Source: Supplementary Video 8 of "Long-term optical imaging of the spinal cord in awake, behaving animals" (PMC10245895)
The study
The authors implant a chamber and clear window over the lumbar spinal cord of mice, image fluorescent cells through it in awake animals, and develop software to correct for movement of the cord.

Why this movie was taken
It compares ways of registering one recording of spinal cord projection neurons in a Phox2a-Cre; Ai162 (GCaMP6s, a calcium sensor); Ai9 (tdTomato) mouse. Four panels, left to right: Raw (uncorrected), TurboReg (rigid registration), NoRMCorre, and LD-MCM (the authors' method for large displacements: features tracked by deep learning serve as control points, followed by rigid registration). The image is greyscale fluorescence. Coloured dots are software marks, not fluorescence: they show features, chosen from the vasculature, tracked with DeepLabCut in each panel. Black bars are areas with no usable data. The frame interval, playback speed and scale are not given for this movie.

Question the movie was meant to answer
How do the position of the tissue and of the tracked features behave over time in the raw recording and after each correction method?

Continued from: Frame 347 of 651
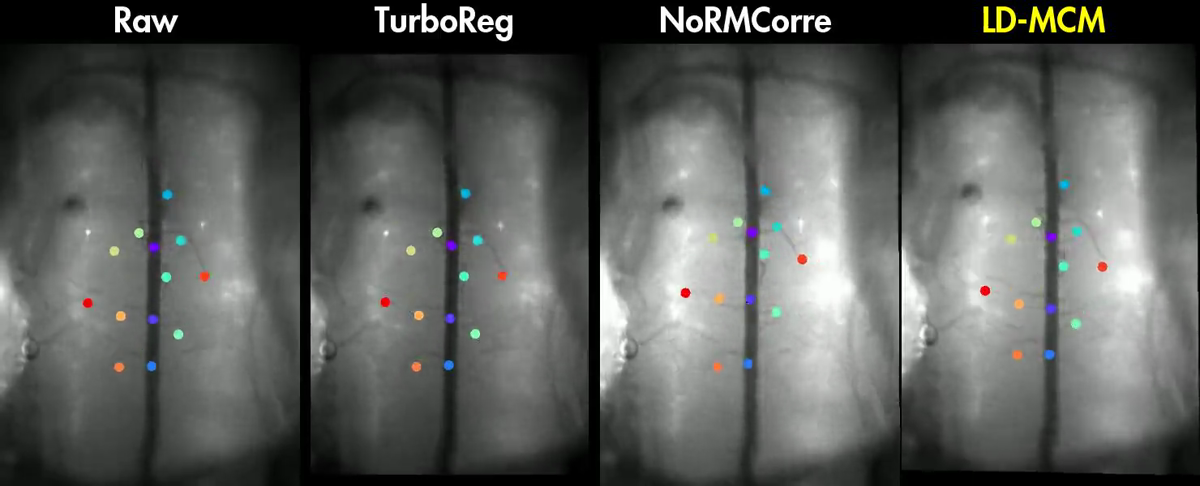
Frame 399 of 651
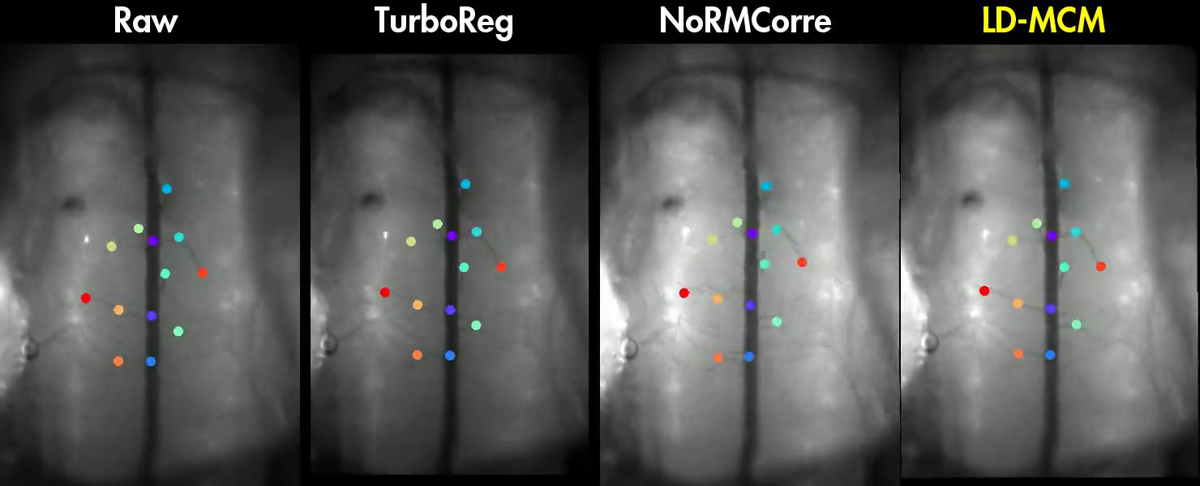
Projection neurons opposite the round patch are probably finishing their burst. Their diffuse GCaMP6s signal falls quickly in the first part of the interval, then slowly, leaving compact points at the lateral cluster. This slowing decline fits calcium clearance and slow sensor decay, and it continues through movements in both directions, so focus alone is unlikely to explain it.

The patch side behaves differently. A curved bright band emerges ahead of the patch as the cord slides along its axis, stays while the cord holds there, and fades on the return. Points near the patch also change with the slide. This is probably tissue moving relative to shading or changing depth, although a small calcium transient is possible.

In LD-MCM the branching vessel rejoins its landmarks at once, leaves them for one more brief jerk soon after, then stays aligned as the glow clears. Lower vessel contrast during the burst may therefore have contributed to the tracking error, alongside rapid motion. TurboReg slightly enlarges the slide; NoRMCorre reduces it, but gaps reopen temporarily across the midline vein.

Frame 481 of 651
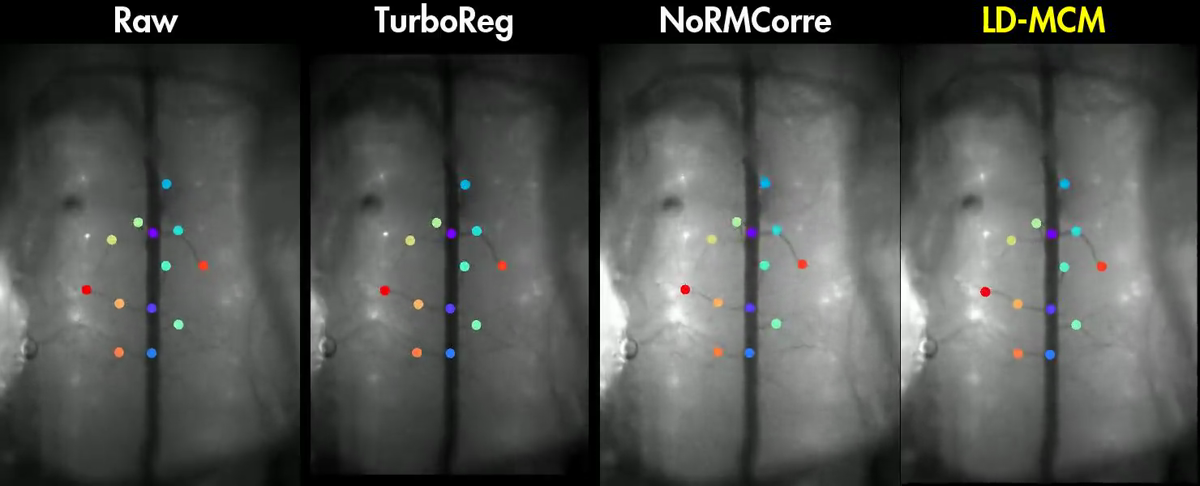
Projection neurons are probably returning toward baseline on both sides, interrupted by one small rise on the patch side. The diffuse GCaMP6s glow keeps fading opposite the patch, and the lateral cluster there falls to faint points, consistent with calcium clearance. On the patch side, late in the interval, a compact point near the branching vessels brightens with the glow around it while the cord holds almost still and the other half does not change; a modest calcium transient fits, though focus may add to it. The rise then begins to fade. A point ahead of the patch also becomes distinct. At the end it is clear even though the patch lies almost where it did at the start, so shading alone does not explain it. Receding glow or better focus probably unmasks a labelled cell; new activity is possible.

The cord makes several short lengthwise slides and reversals, ending close to where the interval began, still well displaced from the start of the recording. During one quick slide, vessels and bright cells shift off their landmarks in LD-MCM, then realign. Because this recurs after the burst has faded, rapid motion is a likelier cause of the tracking error than the low vessel contrast I suggested.

TurboReg follows or slightly enlarges the slides. NoRMCorre steadies the landmarks nearer the patch level for stretches but lets those farther along the cord move, again artificial strain, and at times lets the whole cord jump as in Raw.

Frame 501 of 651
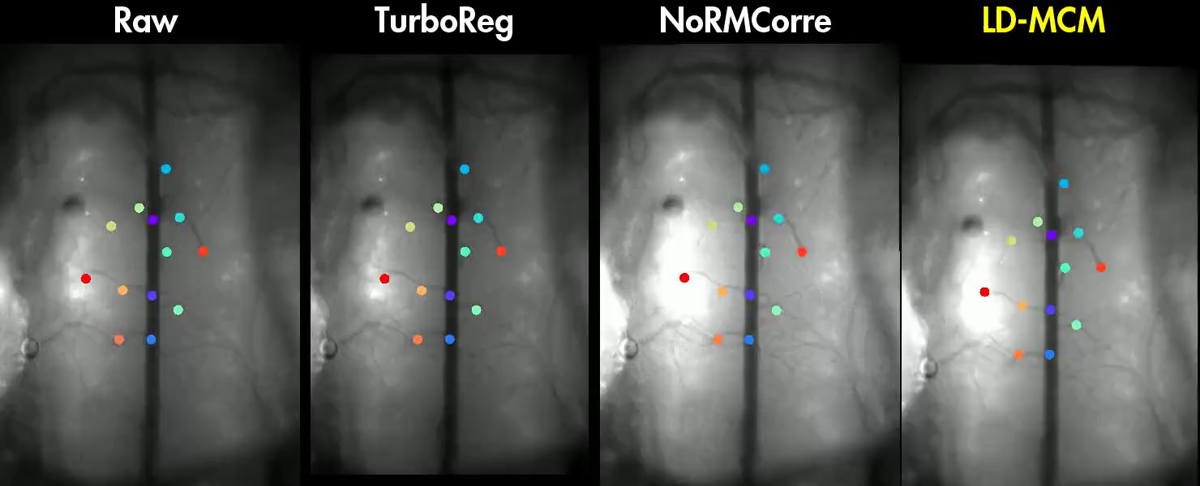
Projection neurons on the patch side have probably begun a new, one-sided burst, the reverse of the earlier one that favoured the opposite half. For most of the interval their GCaMP6s signal changes little while the cord makes small lengthwise slides. Then the glow rises abruptly around the compact points between the patch and the branching vessels, and it keeps intensifying and spreading lengthwise after most of the slide is over. This fits calcium entering these cells and their processes. Raw shows a more modest rise, so the white area in NoRMCorre and LD-MCM is partly display saturation.

A brief jerk of about a vein's width precedes the glow, and a faster slide along the cord's axis accompanies its onset. Motor drive or sensory feedback could link movement and burst; because GCaMP6s rises slowly, which came first is unresolved. Opposite the patch, fine vessels sharpen while the lateral points fade, so some depth change contributes.

In LD-MCM, cells and vessels shift off their landmarks one way, then the other, before realigning. The first shift is the jerk before the glow, further support for rapid motion as the cause. TurboReg and NoRMCorre leave most of the slide.

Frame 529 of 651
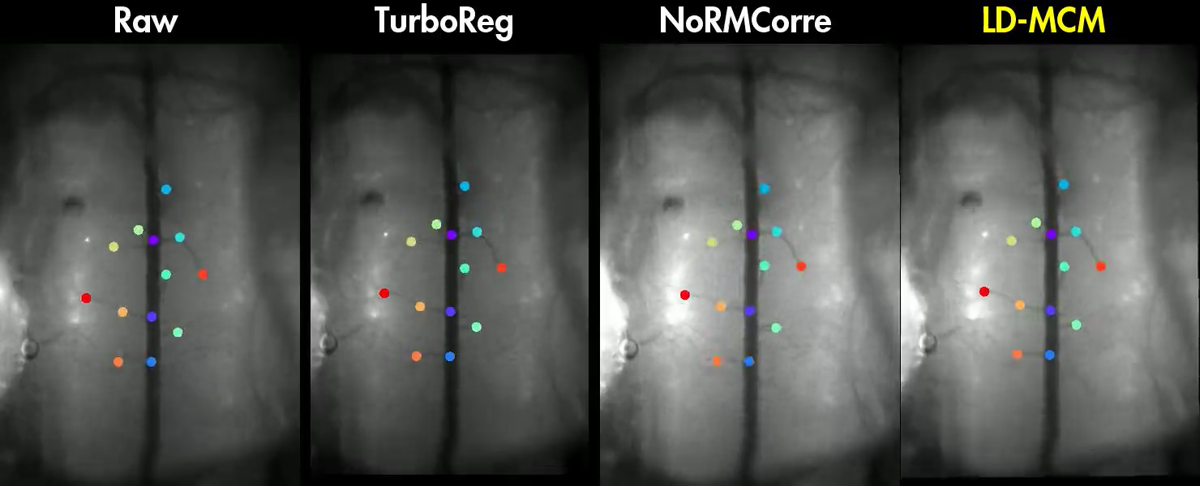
Projection neurons on the patch side are probably past the peak of their burst. Their GCaMP6s glow edges up to its maximum, then fades and shrinks to compact points around the landmark lateral to the midline. Raw shows the same fall, so it is not just display saturation easing. The decline starts near the end of a slide along the cord's axis and continues through a larger reversal, so calcium clearance explains it better than shading or focus alone.

Depth still contributes. As the return slide carries the cord past its starting position, the branching vessel near the midline loses contrast while lateral points opposite the patch become clearer. Tilt could produce this, though a modest calcium rise there is possible. The points flanking the patch swap visibility again as it moves over one and off the other, as expected from shading.

LD-MCM now holds cells and landmarks together. TurboReg removes only a little of the slide, while NoRMCorre shifts central landmarks less than those at either end, again artificial strain.

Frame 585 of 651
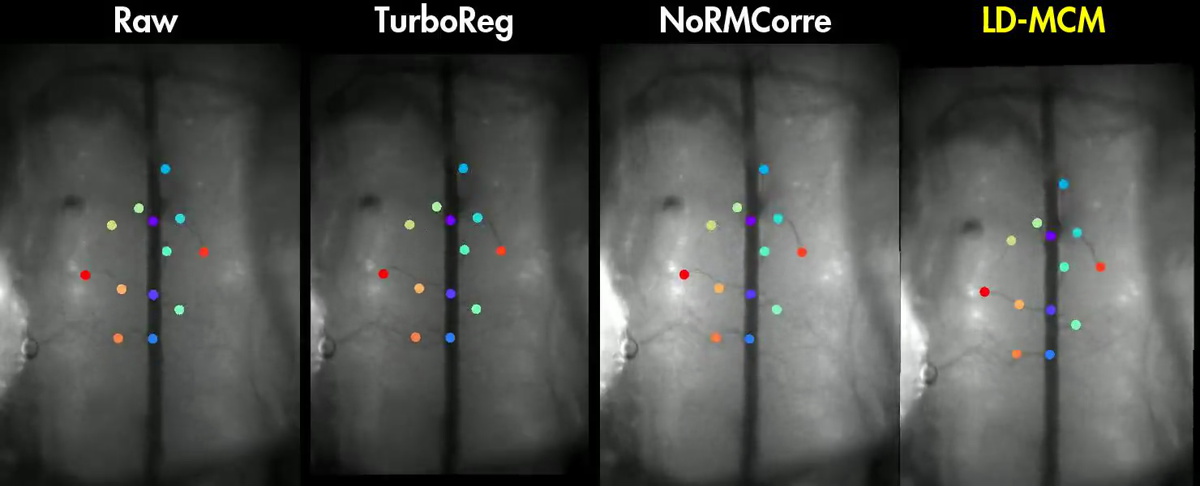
Projection neurons on the patch side are probably returning toward baseline after their burst. Their GCaMP6s glow fades mostly in the first part of the interval, then more slowly, leaving compact points around the lateral landmark. The fade continues through small slides in both directions, so calcium clearance explains it better than focus or shading. Opposite the patch, the lateral cluster stays visible as faint points, with no clear new wave.

The cord first makes short back-and-forth slides, then a faster, larger one at the end. A step or postural adjustment is possible, but behaviour is not shown. As that slide brings the patch up to the bright point beside it, the point vanishes after staying steady through the smaller slides. This is again probably shading, although a fine vessel nearby also loses contrast, so depth may contribute.

LD-MCM holds landmarks and vessels nearly fixed even through the last slide, with a slight tilt of the view. NoRMCorre damps the small slides but, like TurboReg, leaves most of the large one. TurboReg's correction is also intermittent, briefly departing from Raw before the final slide.

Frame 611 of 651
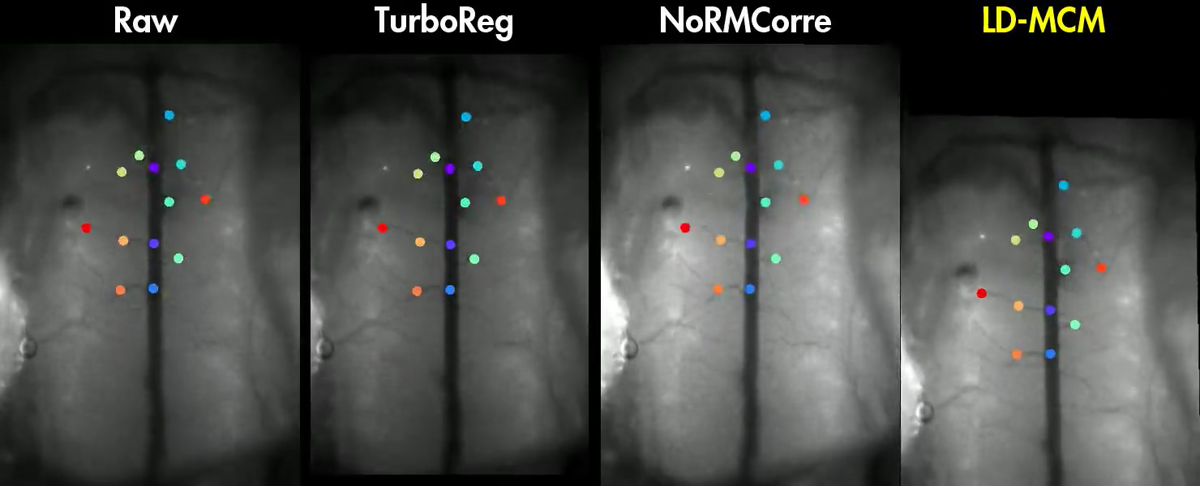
Projection neurons show no clear new burst; the cord makes a sustained slide along its axis. Movement starts slowly and quickens, then nearly pauses before a last fast step that ends well displaced. A posture shift fits, though behaviour is not shown.

With the tissue held still in LD-MCM, the point lost near the round patch reappears as the patch moves off it, and is clearest at the end. Meanwhile the compact points around the lateral landmark fade as the patch nears them. This swap again fits shading, though lingering calcium clearance may add to that fade. Opposite the patch, the branching vessel loses contrast while small points appear beside it and fine vessels farther along stay clear, suggesting that tilt changes which structures are in focus.

TurboReg and NoRMCorre leave essentially the whole slide. LD-MCM keeps landmarks nearly fixed, with a slight tilt. The slipping landmark creeps toward the midline during the last step, again a position-dependent tracking error.

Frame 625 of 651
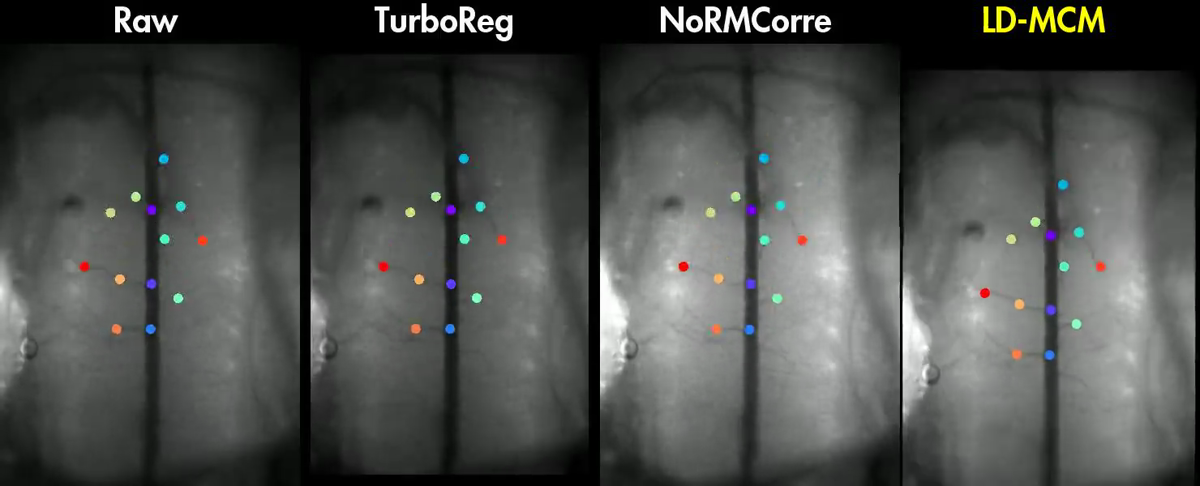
Projection neurons opposite the round patch probably show a small new rise in activity. Their GCaMP6s signal does not increase while the cord is still nearly motionless; it rises with the slide that follows and ends slightly above its level before the cord took up this posture, as a group of faint compact points around the lateral cluster. The patch side only regains what it lost, so a weak one-sided calcium rise is possible. Refocusing probably accounts for much of it, because small points nearer the midline also sharpen as the tilt of the displaced posture is undone.

The cord gives up that posture by sliding back along its axis in two fast steps with a slower stretch between them, perhaps a postural adjustment. The bright point beside the patch disappears as the patch moves onto it, again shading rather than silencing.

TurboReg and NoRMCorre leave nearly the whole slide. LD-MCM holds the vessels nearly fixed and its tilt eases, but the slipping landmark creeps outward again, tracking cord position as before.

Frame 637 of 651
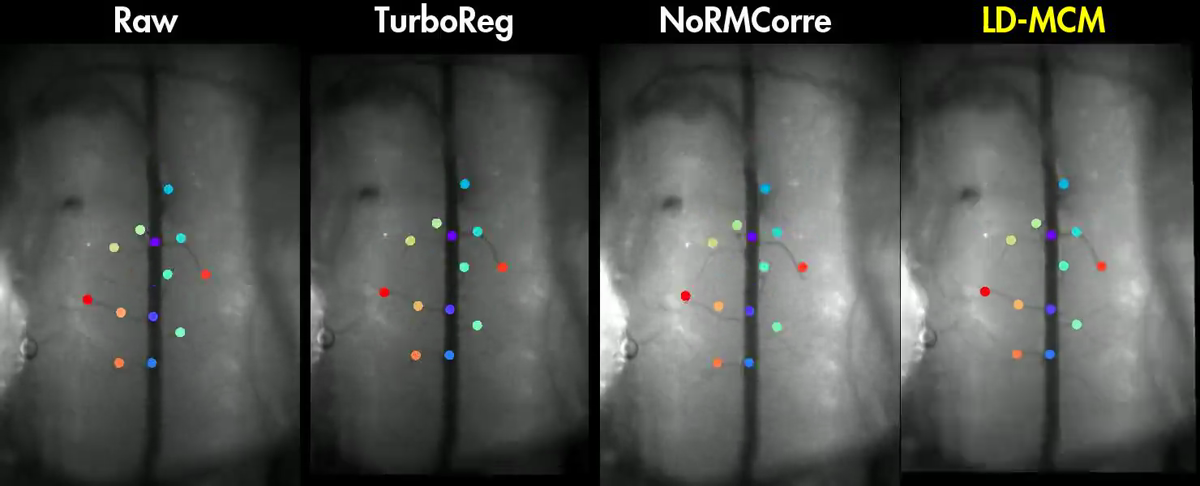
Projection neurons opposite the round patch probably keep the slightly raised GCaMP6s signal they had gained, with only a small dip, as the cord slides through its starting position into a displaced position on the other side. The lateral cluster of compact points persists while the cord makes only small movements, then loses contrast mainly during the fast slide late in the interval. The curved branching vessel in the same half sharpens at that moment, and the overall signal around the cluster barely falls, so cells leaving focus through tilt or depth change probably account for most of the loss.

Beside the patch, labelled points switch as shading predicts. With the vessels steady in LD-MCM, the point ahead of the patch is clear before the slide and dims as the patch reaches it, while the one left behind emerges sharply. Neither needs a change in firing.

TurboReg removes only a small part of the slide. NoRMCorre shifts the central landmarks less than those at either end, again artificial strain. LD-MCM keeps the landmarks nearly fixed, its borders shifting to compensate.

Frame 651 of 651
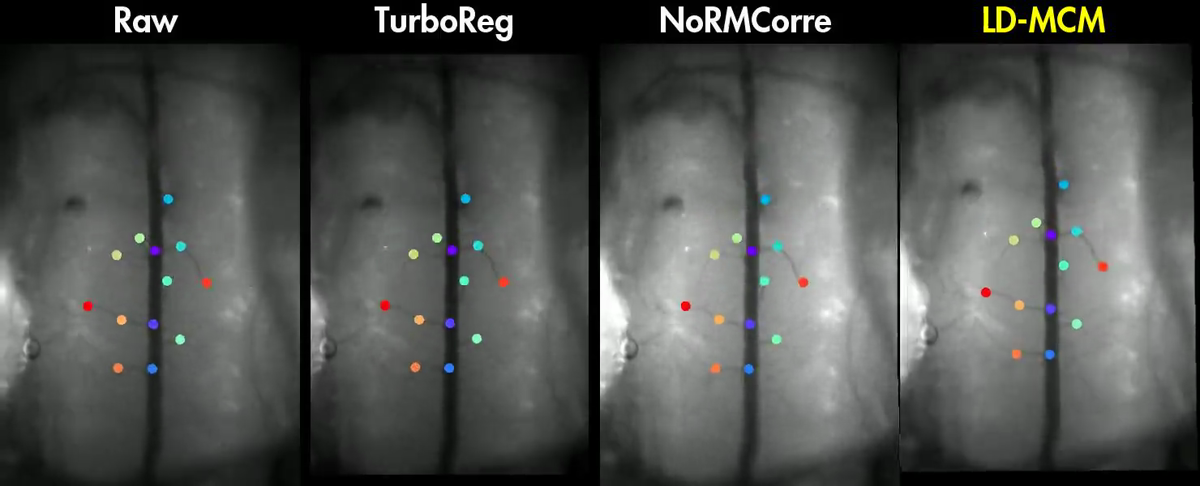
The projection neurons show no strong new burst, and the cord ends the recording nearly settled but well away from where it started. It slides a little farther out along its axis, holds, partly returns, then slides out again and almost stops. The repeat fits stepping or a postural adjustment, though behaviour is not shown.

With the vessels held still in LD-MCM, the labelled point next to the round patch appears when the patch moves off it and vanishes when it moves back, as shading predicts. At the last frame it fades again although the patch has hardly moved, so it probably lies right at the edge of the shadow. The farther point stays visible throughout. Opposite the patch, the lateral cluster is more distinct in Raw too, and the signal across that half is slightly higher than at the start of the interval. Tilt may have returned it to focus, but the signal also exceeds that seen earlier at the same cord positions, so a small sustained calcium rise is probable.

TurboReg enlarges the partial return, while NoRMCorre moves landmarks unevenly during it, again artificial strain. LD-MCM holds them nearly fixed, but cannot undo depth change or shading.

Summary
Phox2a-lineage projection neurons, which in other work largely carry pain, itch and temperature signals to the brain, lie in a soft cord that moves as the spine flexes. Their GCaMP6s signal reports calcium, while unlabelled vessels mark tissue position.

The patch-side half probably became active by about frame 35 and the other half from about 37; both faded by 95–155. The strongest burst arose opposite the patch by 305, peaked near 317, gained a patch-side component by 329–331 and declined from 347 to 481. A small patch-side rise came at about 457–465, and a strong patch-side burst arose by 497–501, peaked near 509 and faded by 529–585. A small rise opposite appeared by 625 and was still present at the end. Diffuse glow probably comes from out-of-focus cells and processes.

Throughout, the cord slid and reversed along its long axis, over a total range of about seven widths of the dorsal vein and to both sides of its starting position. It ended well away from that position. Posture or stepping could drive this, but behaviour is not shown. Times are frame numbers because no frame interval is given.

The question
The movie answers this clearly for lengthwise position, but only partly for recovery of cells. In Raw, vessels and landmarks slide repeatedly and remain displaced at 331, 529 and 651. TurboReg leaves nearly all of the spread in landmark position (about 97% of Raw) and sometimes enlarges slides. NoRMCorre leaves most (about 85%), shifting landmarks unevenly and at times opening gaps across the vein (329–345, and again up to 541). LD-MCM cuts the spread to about 4% of Raw, with landmarks nearly at their frame 1 positions at 237, 331, 529 and 651. It is imperfect: the landmarks themselves are off at 305, and in brief jerks the vessels leave steady landmarks by about one vein width (51, 71, 303, 307, 315, 335, 345–347, 357, 425, 493–497), each time realigning within a few frames. Dots alone therefore overstate its stability. It cannot correct focus changes or shading (237, 277).

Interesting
First, bursts favour different sides: opposite the patch by 305, then the patch side by 501. This could reflect one-sided sensory input or lateralised descending drive. I am fairly confident of the asymmetry, less of its cause. Stimulating each hindpaw separately while filming behaviour would test it.

Second, the three main bursts each appear just after the cord starts to move: a small slide before 35, a large jump at 303 before the glow at 305, and a jerk at 493 before the glow at 497. Movement might feed back onto these cells, or one painful or startling input might drive both; in other work, dorsal-horn Tac1 neurons responded to painful pressure but not to running (PMC10030868). Confidence is low, because GCaMP6s rises slowly, so firing could begin before the visible slide, and many slides bring no burst. Synchronised muscle recordings, with passive movement under anaesthesia as a comparison, could resolve their order.

Third, displacement changes which vessels and cells are sharp (277, 611–651), so the cord probably tilts or changes depth as it slides. I am fairly confident that focus changes, but not of the mechanics. Fast volumetric imaging would measure tilt; tdTomato recorded separately would help distinguish focus and shading from calcium.

